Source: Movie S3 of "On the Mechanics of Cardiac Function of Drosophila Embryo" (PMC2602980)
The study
The authors film the beating tubular heart of living Drosophila embryos with a high-speed line-scanning confocal microscope and follow how the cardiac cells move, in normal and mutant animals. The heart is two rows of cardiac cells forming a tube: a wider posterior part (heart proper) that continues into a narrower anterior tube (aorta). The paper places an aortic valve (Cv1) where the two meet, and ostia valves (Cv2), three sets of paired cells, along the heart proper.

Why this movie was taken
It shows the heart of an embryo carrying a VEGF receptor mutant allele, Vegf c2195, for comparison with normal hearts. Single panel; the wide part of the tube is at left, the narrow part at right. Green is fluorescence; the marker is not stated for this movie, but is probably the nuclear GFP in cardiac cells (Toll-nGFP) used elsewhere in the paper. Embryos were imaged dorsal side down at 25°C. Frames are 25 ms apart, about 6.4 s in all. Scale bar 20 µm.

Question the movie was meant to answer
How do the heart wall and the valve regions move during each beat in this mutant, and how are these movements timed relative to one another?

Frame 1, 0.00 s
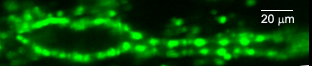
The embryonic heart is a muscular tube built from two facing rows of cardiac cells around a lumen. In the normal fly heart, cardiac cells shorten together to squeeze hemolymph forward into the aorta, then relax while elastic recoil and the tube's attachments reopen the lumen. Ostia admit hemolymph as the heart proper refills, and the paper's aortic valve (Cv1) controls the passage at its front end. This embryo carries a VEGF receptor mutant allele, so the movie asks whether its wall and valve regions still move, and in the proper order.

Here the heart proper is distended, probably relaxed and near full, although one frame cannot show whether it is filling, emptying or at rest. Its two cell rows bow about 20 µm apart around a signal-free lumen, then converge at the junction with the aorta, where the cells probably belonging to Cv1 lie about 8 µm apart. Later work finds specialised valve cells here only in the larva, not in the embryo (PMC13156796), so these may still be ordinary cardiac cells acting as a gate. Beyond them the rows run nearly parallel, only about 6–7 µm apart. The bright spots along both walls are probably cardiac nuclei carrying Toll-nGFP, making them useful trackers of wall motion. Both rows have therefore assembled into a tube with distinct heart and aorta despite the mutation. The ostia cannot be identified with confidence yet.

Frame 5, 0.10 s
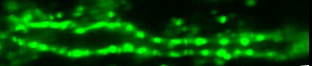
The heart proper has begun to contract, so the mutant's cardiac cells can still drive the walls inward. Its mid-chamber narrows from about 20 to 14 µm, barely moving at first and then quickly after about 0.025 s. The opening frame was therefore the filled chamber just before systole.

As the chamber narrows, the cells at the aortic junction, probably Cv1, are drawn apart from about 8 to 10 µm, already visibly by 0.05 s. The adjoining aorta widens mostly afterwards, from about 6 to 8 µm. This order fits hemolymph being pushed through an opening valve into a compliant aorta, although flow is not visible and active valve opening cannot be separated from passive stretch. The rear of the chamber also spreads, perhaps because some fluid is displaced backward or the walls shift through the focal plane.

Midway along one wall, a cell sits about 3 µm inward of its posterior neighbours, possibly a Cv2 ostial cell. The step was already there in the filled chamber and deepens by less than 1 µm now, so it gives no good sign of an inlet closing.

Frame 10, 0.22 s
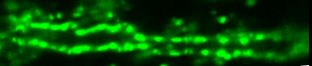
The heart proper is finishing systole while the aortic gate behind the ejected volume closes. The mid-chamber narrows from about 14 to 10–11 µm, with most of the shortening before about 0.17 s and little after, so the cardiac cells are probably approaching their shortest state. At the aortic junction, the paired cells probably belonging to Cv1 reverse their earlier separation. They barely move until about 0.12 s, then draw steadily together from about 10 to 5.5 µm and are still approaching at the end.

The adjoining aorta widens slightly by 0.15–0.20 s and is still wide at the end. An emptying heart, a narrowing junction and a still-distended aorta would fit Cv1 closing to hold hemolymph forward. The junction cells may be contracting themselves, later than the chamber, or simply be passed by a forward-moving contraction wave; these frames cannot separate the two.

The cell projecting inward midway along one wall keeps the same 3–3.5 µm offset it had in the filled chamber, so it moves with the wall and says nothing about whether an ostial inlet is shut.

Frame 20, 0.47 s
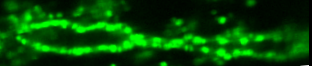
The heart proper passes from end-systole into early diastole, beginning to reopen while its aortic gate is shut. The paired junction cells, probably Cv1, meet by 0.27 s and stay together. The mid-chamber walls hold nearly still until about 0.30 s, then separate, fastest after 0.35 s, widening from about 10–11 to 14 µm. The front of the chamber lags, still narrowing until about 0.35 s before it too opens. Elastic recoil and outside attachments probably pull the walls apart, with the closed junction limiting backflow.

The aorta next to the junction now narrows, its two rows almost meeting by 0.40–0.47 s, while the more anterior aorta stays open. This favours a contraction wave passing forward through the junction, though passive emptying of the aorta could contribute.

At the rear, the cells shift forward and the rows converge into a rounded end, perhaps by late contraction or a focal shift. The step at the mid-wall cell deepens to about 4 µm as its posterior neighbours move outward first, then returns to about 3 µm as it follows. Staggered relaxation can explain this without an ostium opening.

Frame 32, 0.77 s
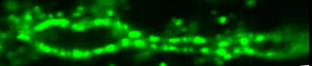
The heart proper continues its diastolic refilling, and relaxation now reaches the aortic gate and then the aorta. The mid-chamber widens from about 14 to 16–17 µm, mostly before about 0.62 s and slowly afterwards, as expected when elastic recoil and stretched attachments approach balance. It has not regained its initial width of about 20 µm.

The paired junction cells, probably Cv1, begin to part at about 0.52–0.57 s. The adjoining aorta reopens next, its nearly touching rows standing about 4–5 µm apart by 0.67–0.77 s, while the more anterior aorta narrows by 1–2 µm. This forward sequence strengthens the case for a travelling wave of contraction followed by relaxation over passive emptying alone, though fluid drawn back into the reopening segment could also narrow the aorta ahead. Cv1 may therefore limit backflow only in early diastole, although a small gap between nuclei does not prove an open lumen.

Front chamber cells shift about 1–2 µm rearward. The chamber had lengthened during the squeeze, its gate moving forward and its rear end backward, so it is now probably shortening again as it widens. The mid-wall cell keeps its step of about 3 µm, leaving its ostial identity unresolved.

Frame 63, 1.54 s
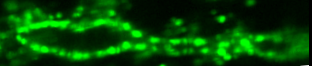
The heart proper spends most of this interval in late diastole, then starts its next systole at the very end. Until about 1.42 s the walls drift apart slowly, bringing the mid-chamber from about 16–17 to 18 µm. This fits slow filling as elastic recoil balances the tension of the attachments. The junction cells, probably Cv1, part gradually from about 5 to 6.5 µm, and the adjoining aorta reopens to nearly 6 µm. Farther forward, the aortic rows come together by about 1.0 s and stay close for the rest of diastole, far longer than the gate or near aorta stayed shut. A slack, poorly filled tube would explain that better than a lasting contraction.

Between 1.42 and 1.54 s the mid-chamber abruptly narrows again to about 16–17 µm, while the rear spreads and the junction widens to about 7.5 µm. The rear walls move first, by 1.52 s, before the middle and front. The first beat began in much the same way, so this is probably the start of another contraction pushing fluid toward an opening gate, though tissue shifting through focus may add to the change. The mid-wall cell moves in with its neighbours and its step hardly changes. The mutant thus repeats its cycle after roughly 1.5 s, most of it spent relaxed.

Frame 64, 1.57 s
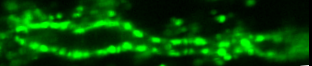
The second systole is now firmly under way. In a single 25 ms step, both walls of the heart proper move inward by similar amounts, narrowing the mid-chamber from about 16–17 to 15 µm. This matches the fast phase of the first contraction and makes simple sideways drift of the tube unlikely. The two rows of cardiac cells are therefore probably shortening almost together here.

The paired junction cells, probably Cv1, move the opposite way, parting from about 7.5–8 to 9 µm. The adjoining aorta widens only slightly, mainly along one row. As in the first beat, the gate region widens while the chamber is still emptying. Rising pressure could push it open, but pull from the shortening chamber wall could do the same, and flow is not visible.

The mid-wall cell moves inward with its neighbours and keeps its step without clearly deepening it. This interval therefore adds little evidence for independent closure of an ostium.

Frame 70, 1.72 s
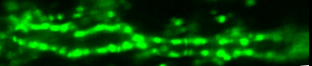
The heart proper completes most of its second ejection, then the aortic gate shuts behind it. At mid-chamber the walls narrow from about 15 to 11–12 µm, mostly before about 1.64 s, so the cardiac cells are probably nearing full shortening.

The aorta widens during the fast part of this squeeze. Next to the gate it gains only about 1 µm, but farther forward two rows that had almost met separate by about 1.62 s and stay 6–7 µm apart. Distension by hemolymph arriving from the chamber is the likeliest cause, although flow is unseen.

The paired junction cells, probably Cv1, stay about 9 µm apart until 1.62–1.64 s, then both move inward, accelerating until they touch at 1.72 s. Closure thus again lags chamber contraction. Because the aorta stays wide, the gate cells are probably contracting themselves rather than collapsing as pressure falls. The mid-wall cell keeps its step, adding nothing on ostial closure.

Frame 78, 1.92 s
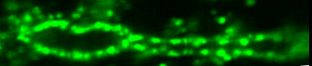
The heart proper turns from end-systole into early diastole, as in the first beat. The mid-chamber holds near 11–12 µm until about 1.74 s, then widens to about 15–16 µm, fastest around 1.82–1.84 s, as relaxing cardiac cells let elastic recoil and attachments pull the walls out. The front of the chamber follows about 0.07 s later.

At the rear, cells shift about 3 µm forward and the rows converge, starting by 1.79 s and slowing after 1.84 s. Since this repeats at the same phase, it is beat-linked: late contraction of the rear end, or recoil from its systolic displacement, with some focal shift possible.

The paired junction cells, probably Cv1, stay together through most of this reopening, which could limit backflow, and begin to part at 1.89–1.92 s while shifting slightly rearward. The adjoining aorta stays roughly 6 µm wide or more, narrowing only briefly and slightly just beyond the gate, unlike its near closure in the first beat. That weakens the earlier case for a contraction wave running into the aorta on every beat. The mid-wall cell moves outward later than its posterior neighbours, so its step deepens to almost 5 µm at 1.82 s and then shrinks again.

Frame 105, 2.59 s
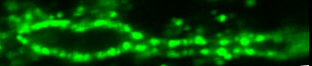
The heart proper spends this interval refilling, and by the end it may be starting a third systole. The mid-chamber widens from about 16 to 18 µm, mostly by about 2.14 s, then hardly changes. This again fits elastic recoil coming into balance with the attachments, with the chamber still short of its initial width.

The paired junction cells, probably Cv1, separate fastest by 2.04 s, then more slowly as they drift slightly forward, so the gate region relaxes later than the chamber. The aorta stays open, narrowing only slightly near the gate, and its forward part does not close as it did in the first diastole. Aortic emptying therefore varies between beats.

At 2.59 s the chamber narrows again, most at the rear, less in the middle and hardly at all near the gate, while the rear rows spread and the junction widens a little. A squeeze that starts at the back and runs forward fits systole, as at the second beat's onset. The mid-wall cell moves in only as far as its neighbours. If it is systole, the beat has come early, after about 1.1 s rather than 1.5 s, suggesting an irregular rhythm.

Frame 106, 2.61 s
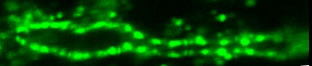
The heart proper has begun its third systole, confirming the early beat suspected at 2.59 s. In one 25 ms step both walls move inward by similar amounts, narrowing the mid-chamber from about 17 to 15–15.5 µm, close to the fast phase of the second contraction. Fast shortening thus returns after roughly 1.05 s, against about 1.5 s before, so the rhythm is irregular. Earlier pacemaker firing is a likely reason, but two intervals cannot tie it to the mutation. Less filling time may also explain why this contraction starts from a slightly narrower chamber than the second.

The paired junction cells, probably Cv1, part from about 7 to 8–8.5 µm, while the adjoining aorta widens only slightly. The sequence of chamber squeezing and gate widening therefore survives the change in rate. The rear rows spread, as at earlier onsets. The mid-wall cell moves inward no more than its neighbours, so independent ostial closure gains no support here.

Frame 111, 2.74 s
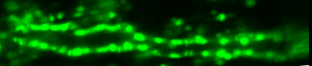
The heart proper drives through most of its third ejection, and its aortic gate starts to close. The mid-chamber narrows from about 15–16 to 12 µm, mostly before 2.69 s and little in the last step, so its cardiac cells are probably nearing full shortening.

The aorta widens by 1–1.5 µm, both near the gate and farther forward, mainly by 2.66 s while the chamber is squeezing fastest. It then stays wide, as expected if ejected hemolymph distends it, although flow is unseen. The paired junction cells, probably Cv1, part further to about 10 µm by 2.66 s, then move together at increasing speed to about 7 µm, without yet touching.

Gate closure thus begins about 0.07 s into rapid squeezing, much as in the second beat. The early beat shortened the relaxed phase but left this delay nearly unchanged, suggesting local conduction or activation delay sets it. The rear end opens and shifts rearward early, while the mid-wall cell keeps its step.

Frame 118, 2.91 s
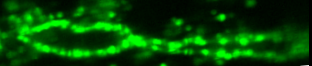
The heart proper turns from end-systole into early diastole, while contraction probably passes forward through the gate into the adjoining aorta. The paired junction cells, probably Cv1, come together by 2.79 s and stay together. The mid-chamber holds near 12 µm until about 2.81 s, then widens to about 15 µm, fastest at the end, as relaxation lets elastic recoil pull the walls out.

Just beyond the gate, the aorta stays about 7–8 µm wide until 2.79 s, then narrows to roughly 3 µm or less, mainly because one row moves inward. The more anterior aorta barely changes. A local squeeze that follows gate closure, while the chamber reopens, favours active contraction over backflow or passive emptying. The first beat did this too, so the second beat looks like an exception, perhaps from failed or weaker spread into the aorta.

The rear cells shift forward and converge, as before. The mid-wall cell moves outward but stays behind its posterior neighbours, so ostial opening remains unproven.

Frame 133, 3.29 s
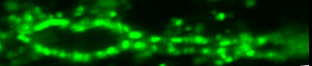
Relaxation reaches the gate and near aorta, and the far aorta closes as they reopen, while the heart proper keeps refilling. The mid-chamber widens from about 15 to 17–18 µm, first quickly to about 16 µm by 3.09 s and then slowly, as elastic recoil comes into balance with the attachments. The paired junction cells, probably Cv1, begin to part at about 3.0 s and stand about 6 µm apart by the end.

Just beyond them, the aortic rows press together most tightly at 2.96–3.06 s, then separate from 3.09 s. The more anterior aorta narrows as this segment reopens, and its rows nearly meet by 3.24–3.29 s. Gate, near aorta and far aorta thus close in turn, as a contraction wave conducted from cell to cell would make them. For the far aorta, passive collapse is as likely: it narrows just as the reopening segment behind could draw fluid back, and after the first beat it stayed shut until the next ejection, longer than a contraction should last.

The first beat showed the same order. The second, where both aortic segments stayed open, probably lost the wave near the gate. The mid-wall cell keeps its inward step.

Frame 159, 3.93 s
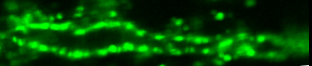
The heart proper rests through late diastole, then fires its fourth systole. Until 3.84 s the mid-chamber gains only about 1 µm, reaching roughly 18.5 µm, as elastic recoil and attachments near balance. The paired junction cells, probably Cv1, and the adjoining aorta also part slightly, while the far aorta stays nearly closed.

By 3.93 s both walls have moved sharply inward, leaving the mid-chamber about 14 µm wide. The junction has widened to about 9 µm and the near aorta to about 8 µm, but the far aorta has not yet reopened. Ejected hemolymph has therefore probably distended only the near segment so far, although wall pull could contribute. The rear rows spread apart and shift rearward again.

This beat follows the third by roughly 1.3 s, after intervals of about 1.5 and 1.05 s. The pacing varies without steadily accelerating, while the contraction pattern repeats. The mid-wall cell moves inward about as far as its posterior neighbours, so it still shows no clear independent ostial closure.

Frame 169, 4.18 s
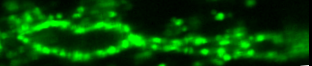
The heart proper ends its fourth ejection and begins to refill behind a closed gate, as contraction again seems to pass into the adjoining aorta. The mid-chamber narrows only slightly more by about 4.01 s, holds near 13 µm through 4.06 s, then widens to about 16 µm, fastest after 4.13 s as relaxation lets recoil pull the walls out.

The paired junction cells, probably Cv1, close in gradually until 4.01 s, almost touch by 4.06–4.08 s and are together by 4.11 s. Closure thus precedes most of the reopening and could limit backflow.

By about 4.11 s the crowded cells of the far aorta resolve into two separate rows, late in this beat. Fluid pressed forward from the gate and near aorta may be reopening it, though its own relaxation could contribute. The aorta beside the gate narrows from about 8 µm at 4.03 s to 3–4 µm by 4.18 s, repeating the first and third beats. The rear rows converge and shift forward, while the mid-wall cell lags its posterior neighbours slightly and keeps its step.

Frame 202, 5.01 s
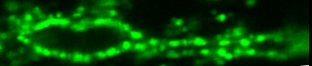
The heart proper spends this whole interval in diastole, relaxing from back to front without firing a fifth systole. The mid-chamber widens from about 16 to 18.5 µm, mostly by 4.46 s, then slows as recoil and attachments approach balance. The paired junction cells, probably Cv1, have parted by 4.33 s and reach about 6 µm by 4.73 s. The gate thus held together only in early diastole again, and any later block to backflow must come from elsewhere or from parts of the valve not seen here.

The near aorta closes most tightly at 4.23–4.28 s, its rows pressed together as the gate cells begin to part, is still narrow at 4.33 s, then widens to 6 µm or more by 4.73 s, later than the chamber. The far aorta stays open throughout, unlike its near closure after the third beat. The contraction wave therefore probably faded in the near aorta this time, so forward spread varies between beats.

The mid-wall cell moves outward and its step shrinks by about 1 µm as it catches up with its posterior neighbours, but it also dims, so a focal shift may add to this and neither shows an ostium opening.

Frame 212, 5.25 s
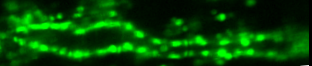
The heart proper rests in late diastole until about 5.18 s, then fires its fifth systole, starting toward the rear. By 5.20 s the rear and middle walls have begun moving inward while the front chamber and gate have barely changed; by 5.25 s the front has followed, leaving the mid-chamber about 14 µm wide, down from nearly 19. Activation thus probably spreads forward from the rear within a few hundredths of a second, in the same direction as at the earlier onsets. The spacing from the fourth beat is again roughly 1.3 s.

The paired junction cells, probably Cv1, part from about 7 to 10 µm and the near aorta widens by about 1 µm. The far aorta has only begun to spread, so any ejected fluid has distended little of it yet.

The chamber also lengthens as it narrows, its rear cells moving backward and its front cells forward, suggesting mainly circumferential shortening. The mid-wall step sharpens, but brighter material comes into focus there, so ostial closure remains uncertain.

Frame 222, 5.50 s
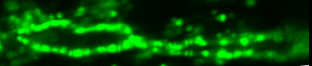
The heart proper finishes its fifth ejection and starts relaxing from the rear, while contraction passes forward into the gate and near aorta. Mid-chamber narrows only from about 14 to 12 µm by 5.38 s, then reopens to about 14 µm. By 5.50 s one rear wall has bowed clearly outward, yet the part of the chamber nearest the gate has scarcely begun to widen. Relaxation therefore probably follows the same back-to-front path as activation.

The paired junction cells, probably Cv1, approach slowly until 5.33 s, then quickly from both sides, touching by 5.43 s, before most reopening. They also shift about 2 µm rearward while the rear cells converge and move forward, so the chamber probably shortens lengthwise as it relaxes.

The near aorta stays about 7–8 µm wide until the gate is closing, then narrows until its rows stand 4 µm apart or less by 5.50 s; the far aorta stays wide. The mid-wall step deepens mainly because its posterior neighbours move outward first, so staggered relaxation can explain it without ostial closure.

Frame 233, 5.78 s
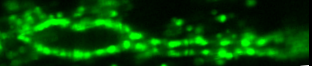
Relaxation sweeps forward from the chamber through the gate and near aorta, and as the near aorta reopens the far aorta starts to narrow. The mid-chamber widens from about 14 to 17 µm, half of it by 5.60 s and the rest more slowly. The front chamber, the last part to relax, now bows outward too, so recoil has spread along the whole chamber.

The paired junction cells, probably Cv1, stay together until about 5.58 s, begin to part at 5.60 s and stand about 6 µm apart by the end. The near aorta's rows press together at 5.55–5.65 s, then reopen to about 6 µm. As they do, the far aorta narrows by 1–3 µm, mostly after 5.68 s. This order again fits a conducted contraction, although fluid drawn back toward the reopening segment could also narrow the far aorta.

The mid-wall cell moves outward and its step shrinks as it catches up with its posterior neighbours, supporting staggered relaxation, though it also dims, so focus may contribute.

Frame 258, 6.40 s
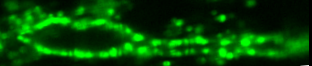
The heart proper rests through late diastole, refilling slowly with no clear sixth systole by the end, as expected if beats keep their roughly 1.3 s spacing. The mid-chamber widens from about 17 to 18.5 µm, mostly before 5.95 s, and the part nearest the gate opens by almost 3 µm, mostly before 6.20 s, so the front is still relaxing last.

The far aorta goes on narrowing, and at one place its rows nearly meet between about 5.9 and 6.1 s. They are apart again by about 6.2 s, with no new ejection to push them open. A brief squeeze that relaxes by itself fits contraction reaching this far after the near aorta, whereas after the first and third beats the far aorta stayed shut until the next ejection. Passive movement of fluid could still contribute.

The near aorta hardly changes at about 6 µm. The paired junction cells, probably Cv1, part from about 6 to 8 µm while drifting 1–2 µm forward, so the chamber seems to re-lengthen slowly. The gate and mid-chamber also shift sideways in opposite directions after 6.1 s, a slight tilt of the tube that may contribute.

Across five beats, this mutant keeps the order of chamber squeeze, delayed gate closure and chamber reopening, while its rhythm and aortic spread vary. Ostial closure remains unproven, and one embryo cannot tie any of this to the mutation.

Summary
The mutant heart works as a pulsing tube: its cardiac cells squeeze the wide heart proper, a gate at its front then closes, and recoil and attachments probably reopen the chamber. Five systoles start near 0.04, 1.5, 2.6, 3.85 and 5.2 s, at intervals of about 1.5, 1.05, 1.3 and 1.3 s. The mid-chamber narrows from 18–20 to 11–13 µm within about 0.2 s, while the gate, probably Cv1, first widens to 9–10 µm, as if pushed or pulled open. Its paired cells then meet at about 0.27, 1.73, 2.79, 4.1 and 5.43 s, before most of the chamber's reopening, and part about 0.2–0.3 s later. In all but the second beat, the near aorta closes just after the gate and reopens about 0.2–0.3 s later; the far aorta then nearly closes after beats 1, 3 and 5 but stays open after 4. This fits a forward contraction wave of varying reach, with passive collapse possible in the far aorta. Most of each cycle is slow refilling. Flow itself is never visible.

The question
The movie answers this partly. It is clear for the walls and the junction: facing walls move inward together, starting at the rear and reaching the front about 0.01–0.02 s later in every beat. This lag is shorter than one frame, so it is interpolated, and scan timing could add to it. The junction widens during the squeeze and closes about 0.20–0.25 s after onset, then the chamber reopens, front last, followed by the gate and near aorta. The second beat shows the squeeze and closure best (1.54–1.72 s), the third shows the spread into the aorta (2.79–3.29 s), and the fifth shows back-to-front order best (5.18–5.50 s). It does not resolve ostial timing: one mid-wall cell sits about 3 µm inward at all times, and its step changes mainly because its posterior neighbours relax first. Cv1 is identified only by position; other work finds specialised valve cells only in the larva, not the embryo (PMC13156796). The study's normal heart (Movie S1) shows the same order, with its gate closing about 0.2 s after onset, but it beats every 0.7–0.9 s. The slower rhythm here is the clearest difference, yet one embryo of each cannot tie it to the mutation.

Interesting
1. Aortic spread varies. The far aorta nearly closes after beats 1, 3 and 5, but not after 2 or 4; in the second beat even the near aorta stays open, whereas in the normal heart the near aorta closes on every beat. After beats 1 and 3 the far aorta reopens only with the next ejection, but after 5 it reopens by itself. Conduction may be marginal beyond the gate, perhaps failing on alternate beats, or fluid movement may collapse a slack tube. The variation is fairly certain, its cause is not. Calcium imaging along the aorta, with gap-junction knockdown and matched normal embryos, would test it.

2. The chamber lengthens as it narrows, with rear cells moving backward and front cells forward, then shortens in early diastole, in each beat (clearest at 5.20–5.50 s). Circumferential shortening at near-constant wall volume could do this, though focal shift at the rear may contribute. I am moderately sure. Tracking nuclei in three dimensions, and cutting the attachments, would test it.

3. Gate delay stays at 0.20–0.25 s although beat intervals vary from 1.05 to 1.5 s, and is similar in the faster normal heart. A local activation delay, rather than filling time, may set it. Confidence is moderate with five beats. Optogenetic pacing at several rates would test it.

